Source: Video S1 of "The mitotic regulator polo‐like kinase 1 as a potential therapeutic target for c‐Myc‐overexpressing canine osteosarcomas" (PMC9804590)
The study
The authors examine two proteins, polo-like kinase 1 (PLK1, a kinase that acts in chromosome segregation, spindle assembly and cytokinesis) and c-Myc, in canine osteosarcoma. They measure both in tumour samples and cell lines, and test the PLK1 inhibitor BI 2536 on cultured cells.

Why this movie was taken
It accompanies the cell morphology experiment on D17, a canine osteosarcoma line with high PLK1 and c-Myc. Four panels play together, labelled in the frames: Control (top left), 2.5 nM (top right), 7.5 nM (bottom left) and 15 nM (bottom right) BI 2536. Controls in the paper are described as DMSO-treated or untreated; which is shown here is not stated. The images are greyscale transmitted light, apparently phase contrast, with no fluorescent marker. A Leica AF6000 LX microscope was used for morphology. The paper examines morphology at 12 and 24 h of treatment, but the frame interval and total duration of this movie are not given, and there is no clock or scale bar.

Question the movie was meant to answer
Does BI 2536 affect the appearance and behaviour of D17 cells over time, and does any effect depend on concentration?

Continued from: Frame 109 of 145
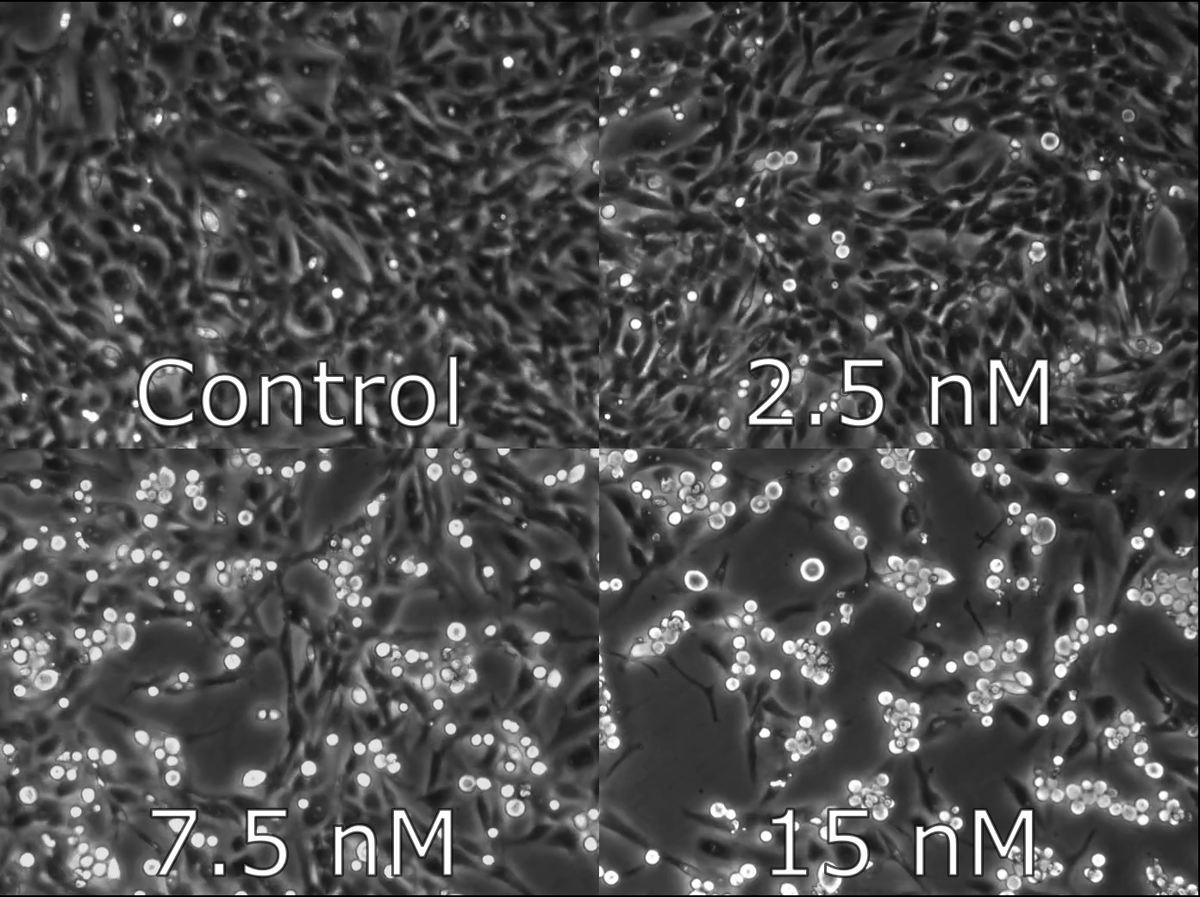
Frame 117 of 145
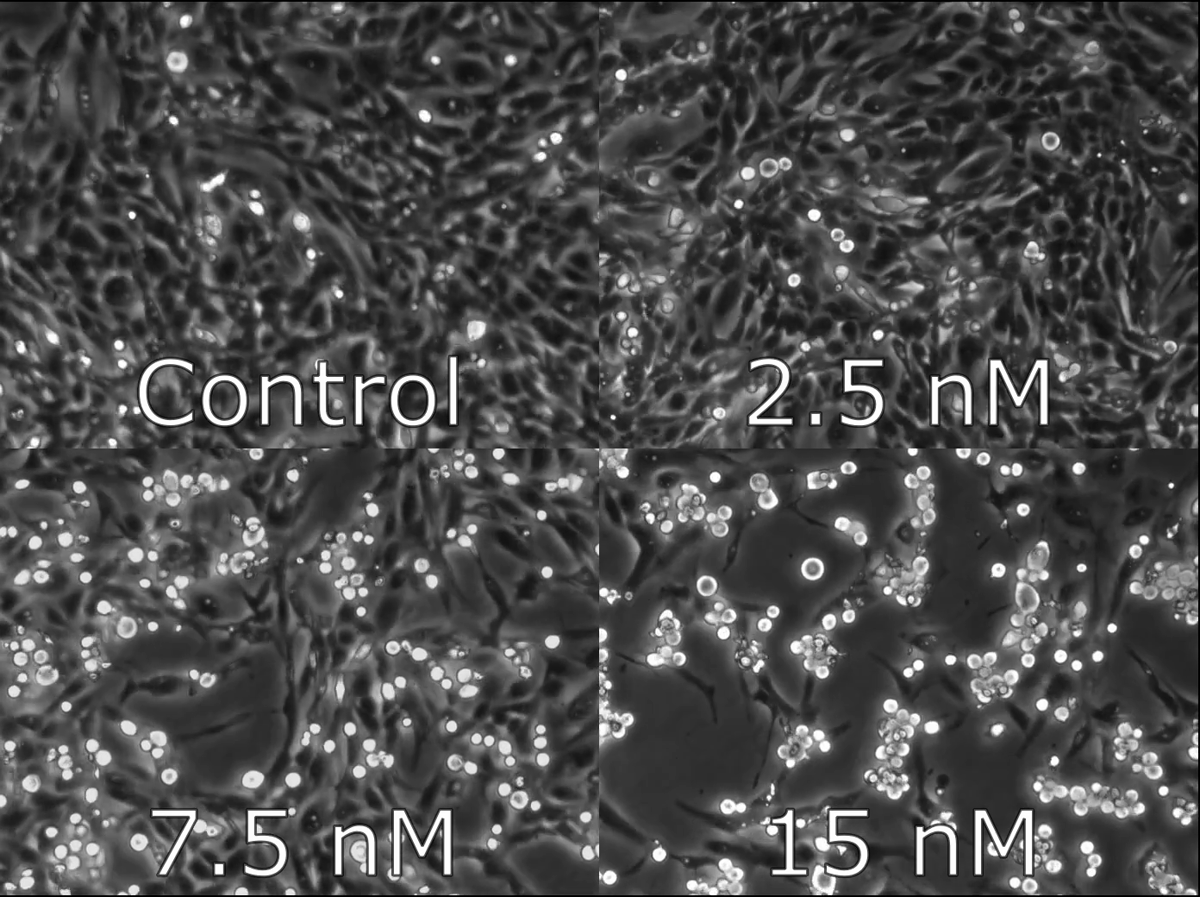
The 15 nM culture loses more spread cells, and one contraction can be followed closely. Beside the retracted crescent-shaped cell, a flat cell's edges brighten within about a frame as it pulls into a long strip, which narrows and then shortens into a bright ovoid over the next several frames. Round cells end strung along it toward the lobed group below, and wider bare substrate is left around it. Detachment of the cell's edges under actomyosin tension probably drives this; mitotic entry is possible, but it has not become a sphere. A pale cell near the upper edge also condenses into a small bright body. Lower down, two lobed groups join into a column, so clusters still merge. The large sphere remains undivided.

At 7.5 nM the new pair in the central gap loses its brightness within one or two frames and flattens, and thin spread cells occupy that place afterwards. This is consistent with completed division, so PLK1 activity at this dose is still enough for some cells to get through mitosis. Thinning nevertheless appears away from the gap, with spread cells drawn into narrow processes near the far side.

At 2.5 nM, several more pale, sharply outlined cells appear, suggesting local retraction or abnormal rounding, but the layer stays nearly continuous. Control cells remain confluent with scattered bright bodies.

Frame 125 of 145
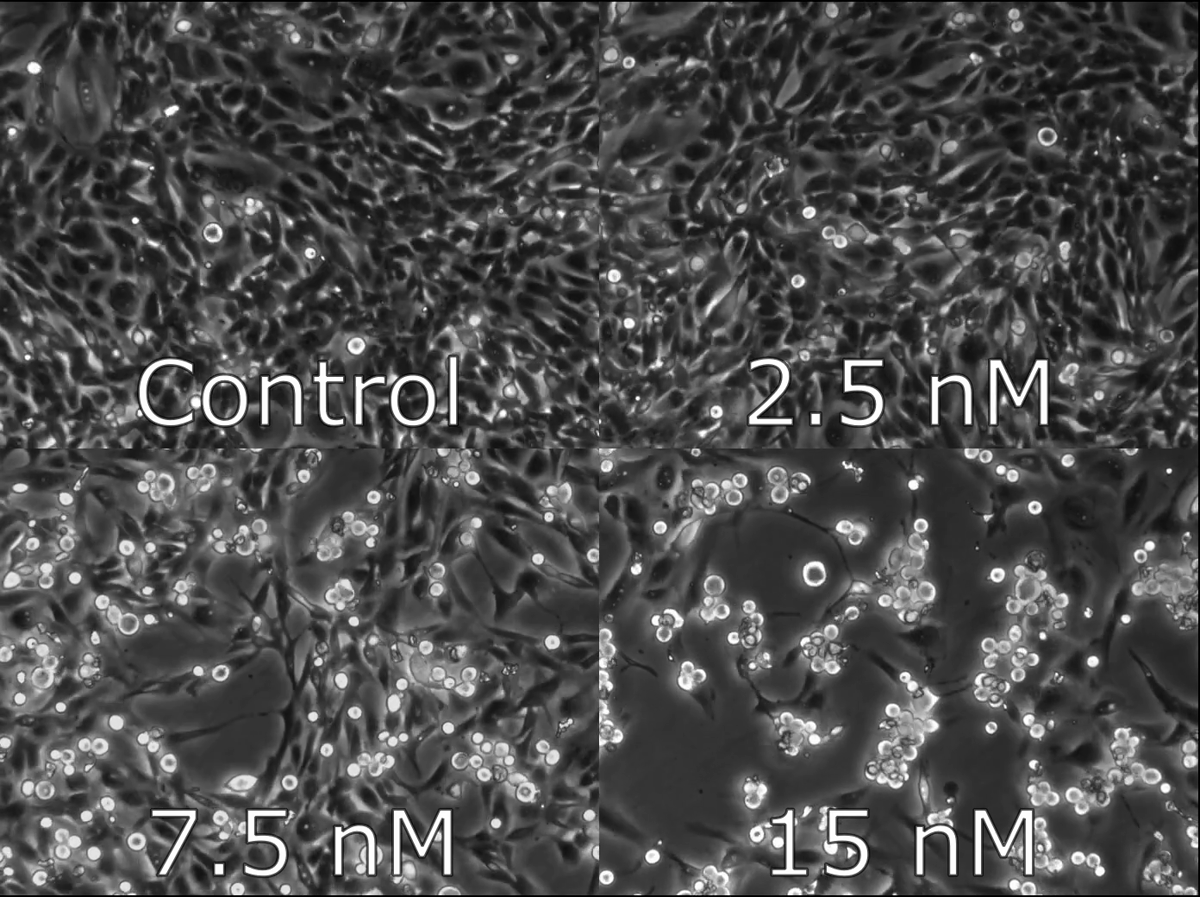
The 15 nM culture keeps turning its remaining spread cells into contracted bodies within clumps. Between two groups, a flat cell forms a pale peak strung on thin processes, then within about a frame an angular, pointed body sits on the column of round cells, with a fine strand still leading away. This fits tension outlasting weakening adhesion. Higher up, a column of round cells shortens and folds into the clump that formed above the central rosette, around a pale, tapering body, again favouring dragging over cleavage. The retracted strip gives way to a rounder, paler mass ringed by small spheres.

Near the upper edge a long-round cell breaks into small irregular fragments within about two frames, most consistent with apoptosis. The large sphere, smooth until now, becomes irregular and mottled for a frame or two and then ring-like again. It has not divided, but its cortex is stirring, as before blebbing, death or mitotic exit.

At 7.5 nM, more substrate opens near the upper and far edges as spread cells thin.

Control and 2.5 nM layers stay nearly continuous. Focus sharpens in every culture in the last frame, which dims round cells everywhere, so changes in brightness there are not biological. One 2.5 nM ring-like cell remains undivided throughout, possibly delayed, but most of the pale cells noted before do not build up.

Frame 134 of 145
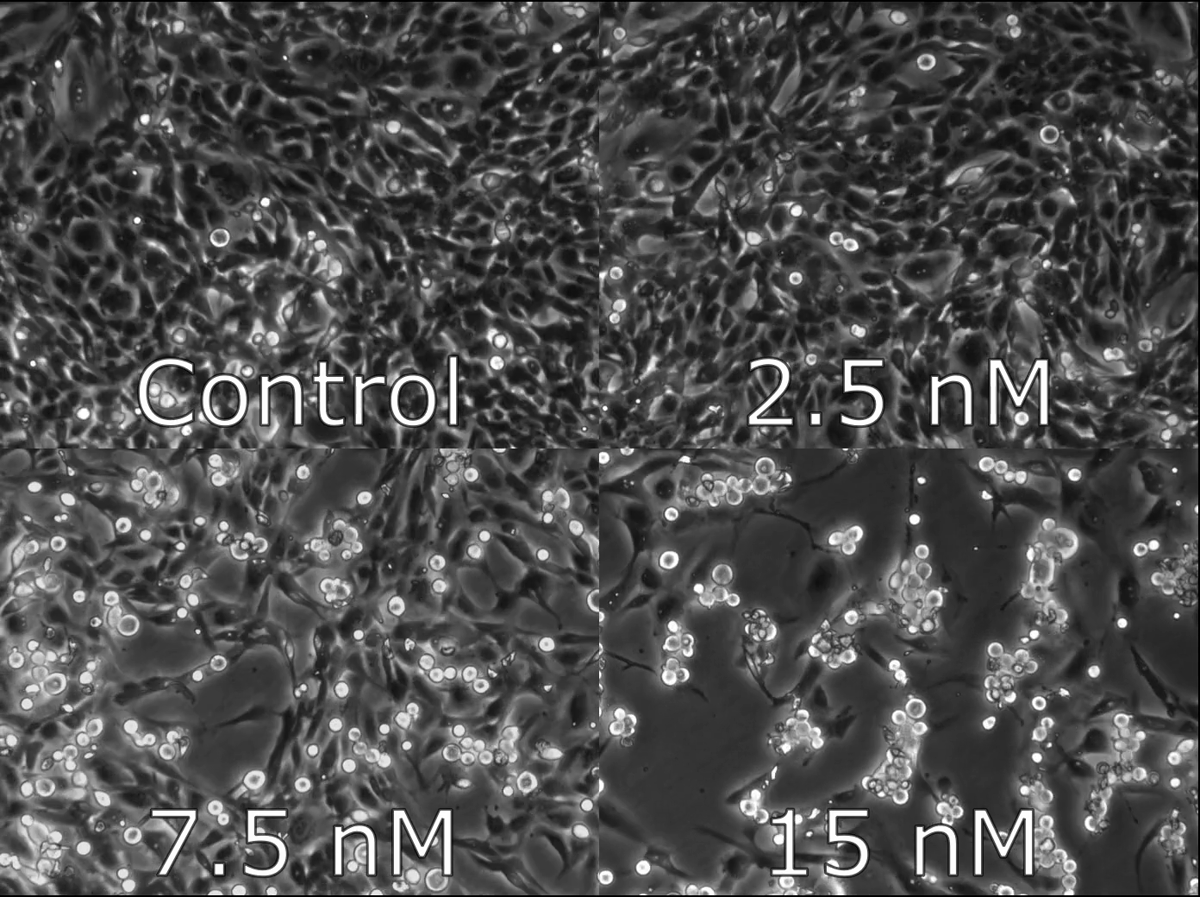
The 15 nM culture now shows its most informative exit from rounding: the large sphere, undivided for much of the movie, flattens back onto the substrate as one cell. Within about two frames its bright edge gives way to a broad, pale disc, which then dims and thins into a dark, spread cell with no visible daughter beside it. This fits mitotic slippage, in which slow cyclin B loss lets a checkpoint-arrested cell leave mitosis without dividing, probably as a tetraploid. My suggestion that this sphere might already be dying was wrong, and so was the impression that rounded cells have almost no route back to spreading. Its DNA content and long-term survival are unknown. Most neighbours stay rounded or clumped, so this outcome looks rare.

At 7.5 nM, a thin cell bridging the central gap loses its long attachment and shortens, another sign of retraction.

Control cells remain confluent, with a local rise in bright and pale bodies, perhaps divisions or crowding. One ring-like 2.5 nM cell is still undivided.

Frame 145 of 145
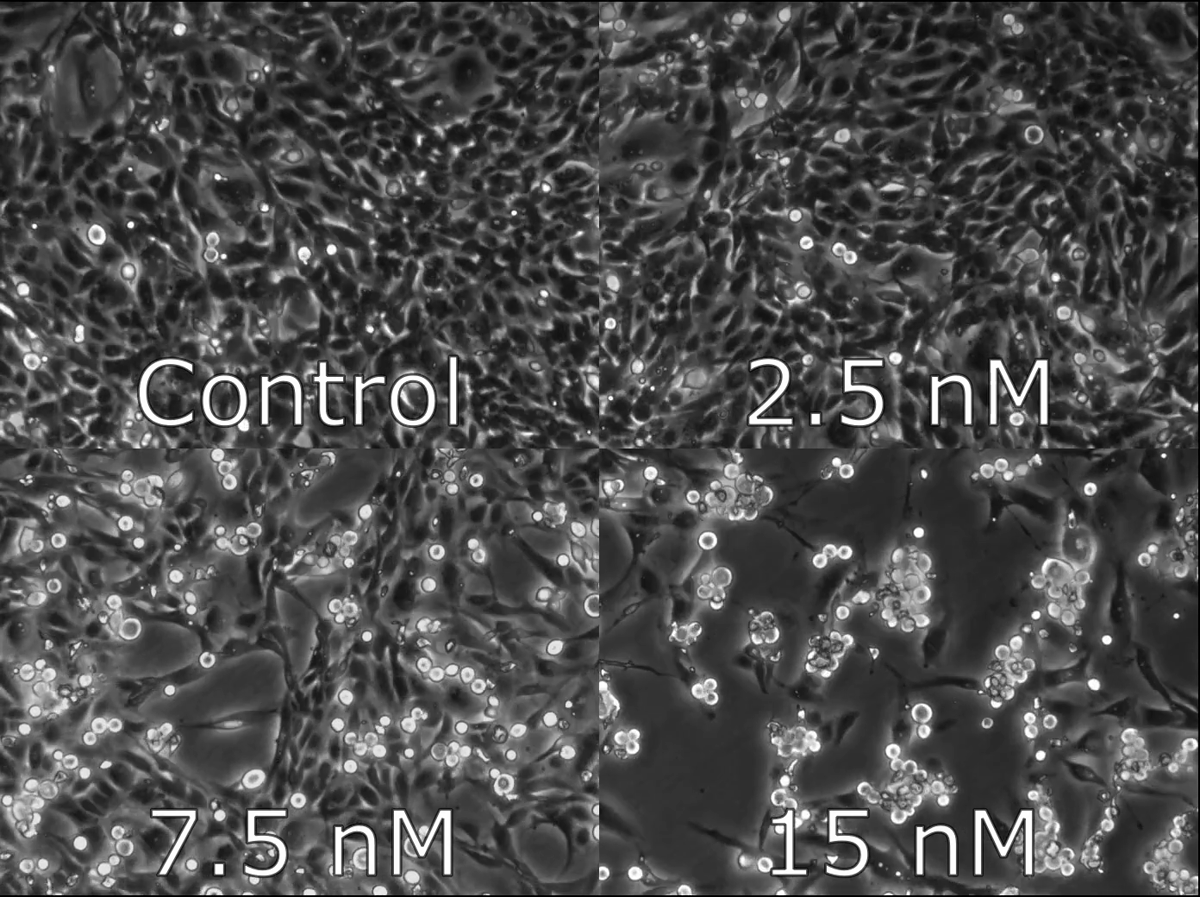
By the end, the 15 nM culture has largely lost its layer: clumps of rounded or granular cells stand on bare substrate between a few thin survivors. The clumps stay mobile. One column near the open patch splits within a few frames into two small groups that stay apart, while another contracts into a rosette and leaves a large, still-undivided sphere above it, so many lobes are probably separate cells or fragments held by weak contacts. Not every survivor is retracting: a long, branched process near the upper edge keeps its hold on the substrate to the last frame.

At 7.5 nM, the spindle cell in the central gap thickens and brightens as it contracts, but many spread cells remain. My early suggestion of a response ceiling therefore held only for rounding; layer loss still depends on dose.

The control's local bright patch flattens back into confluence, favouring transient division or crowding. A large control cell there that had been round since before this interval lengthens and becomes a pair, so a slow mitosis can probably still complete without the drug. The 2.5 nM layer also holds, with one ring-like cell still undivided. Together this fits PLK1 inhibition blocking most productive division between 2.5 and 7.5 nM, though phase contrast cannot prove mitotic arrest or apoptosis in individual cells.

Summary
D17 cells normally spread, crawl, round up to divide and flatten again. BI 2536 probably breaks this cycle at mitosis: with too little PLK1 activity, spindles should assemble poorly and the checkpoint should hold cells round. The movie has no clock, so times are frames, and time is probably skipped between frames 30 and 31, so rates across that step are unknown.

At frame 1 all four cultures are similar loose networks. Rounded cells begin accumulating at 15 nM, and less clearly at 7.5 nM, by frame 19. They are abundant at both doses by frame 54, as expected if asynchronous cells enter mitosis one after another but rarely complete it. From about frame 48 some 15 nM cells become lobed, collapse or fragment, consistent with death or aberrant cleavage. Spread cells then retract, gaps widen (frames 78–109), and by 145 clumps stand on mostly bare substrate. The 7.5 nM culture keeps many rounded cells but also many spread ones. Control and 2.5 nM cells fill their gaps and form nearly continuous layers, with bright pairs that flatten, consistent with completed division.

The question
Yes: BI 2536 changes D17 appearance and behaviour, and the effect depends on concentration. The movie answers this clearly for morphology. Frame 1 shows comparable starts. Frame 54 shows heavy rounding at 7.5 and 15 nM but not at 2.5 nM, placing the visible threshold between 2.5 and 7.5 nM, close to the 9 nM half-maximal dose reported for HeLa cells [PMC2945759]. Frames 109 and 145 separate the higher doses, because only 15 nM largely loses its layer; by frame 117 about a third of its field is featureless, against roughly an eighth at 7.5 nM and a twentieth in control. A weak 2.5 nM effect is possible but unproven.

The movie answers the mechanism only partly. Without chromosome or death markers, mitotic arrest and apoptosis are inferred. Some control cells also stay round for long. One field per dose, without replicates, gives no statistics.

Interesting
1. A large 15 nM cell that contracts near frames 57–59 stays round for about 65 frames, distorts briefly at 122–124, then flattens from frame 126 and is a dark, spread cell by 133, without a visible daughter. This could be mitotic slippage into a tetraploid, drug-tolerant survivor; cardiac fibroblasts escape BI 2536 arrest with multi- or micronucleated nuclei [PMC2945759]. I am confident of the respreading, less so of slippage. Labelled histone, a cyclin B reporter and longer tracking would test it.

2. Rounded 15 nM cells gather into clumps that merge and split (frames 78–145), sometimes as a spread cell contracts among them. Retracting neighbours may drag them while weak contacts hold them together. I am moderately confident. Membrane labels would separate whole cells from fragments, and mild myosin inhibition would test the role of tension.

3. At frame 54, 7.5 nM rounds cells almost as heavily as 15 nM, yet it keeps much more of its layer at 145. More 7.5 nM cells may escape and divide: one round cell in the central gap becomes a pair at frames 108–109 and flattens within two frames. Alternatively, 15 nM may also weaken interphase adhesion. The difference is clear, its cause uncertain. Lineage tracking with a cell-cycle reporter, and dosing of G1-arrested cells, would distinguish these.

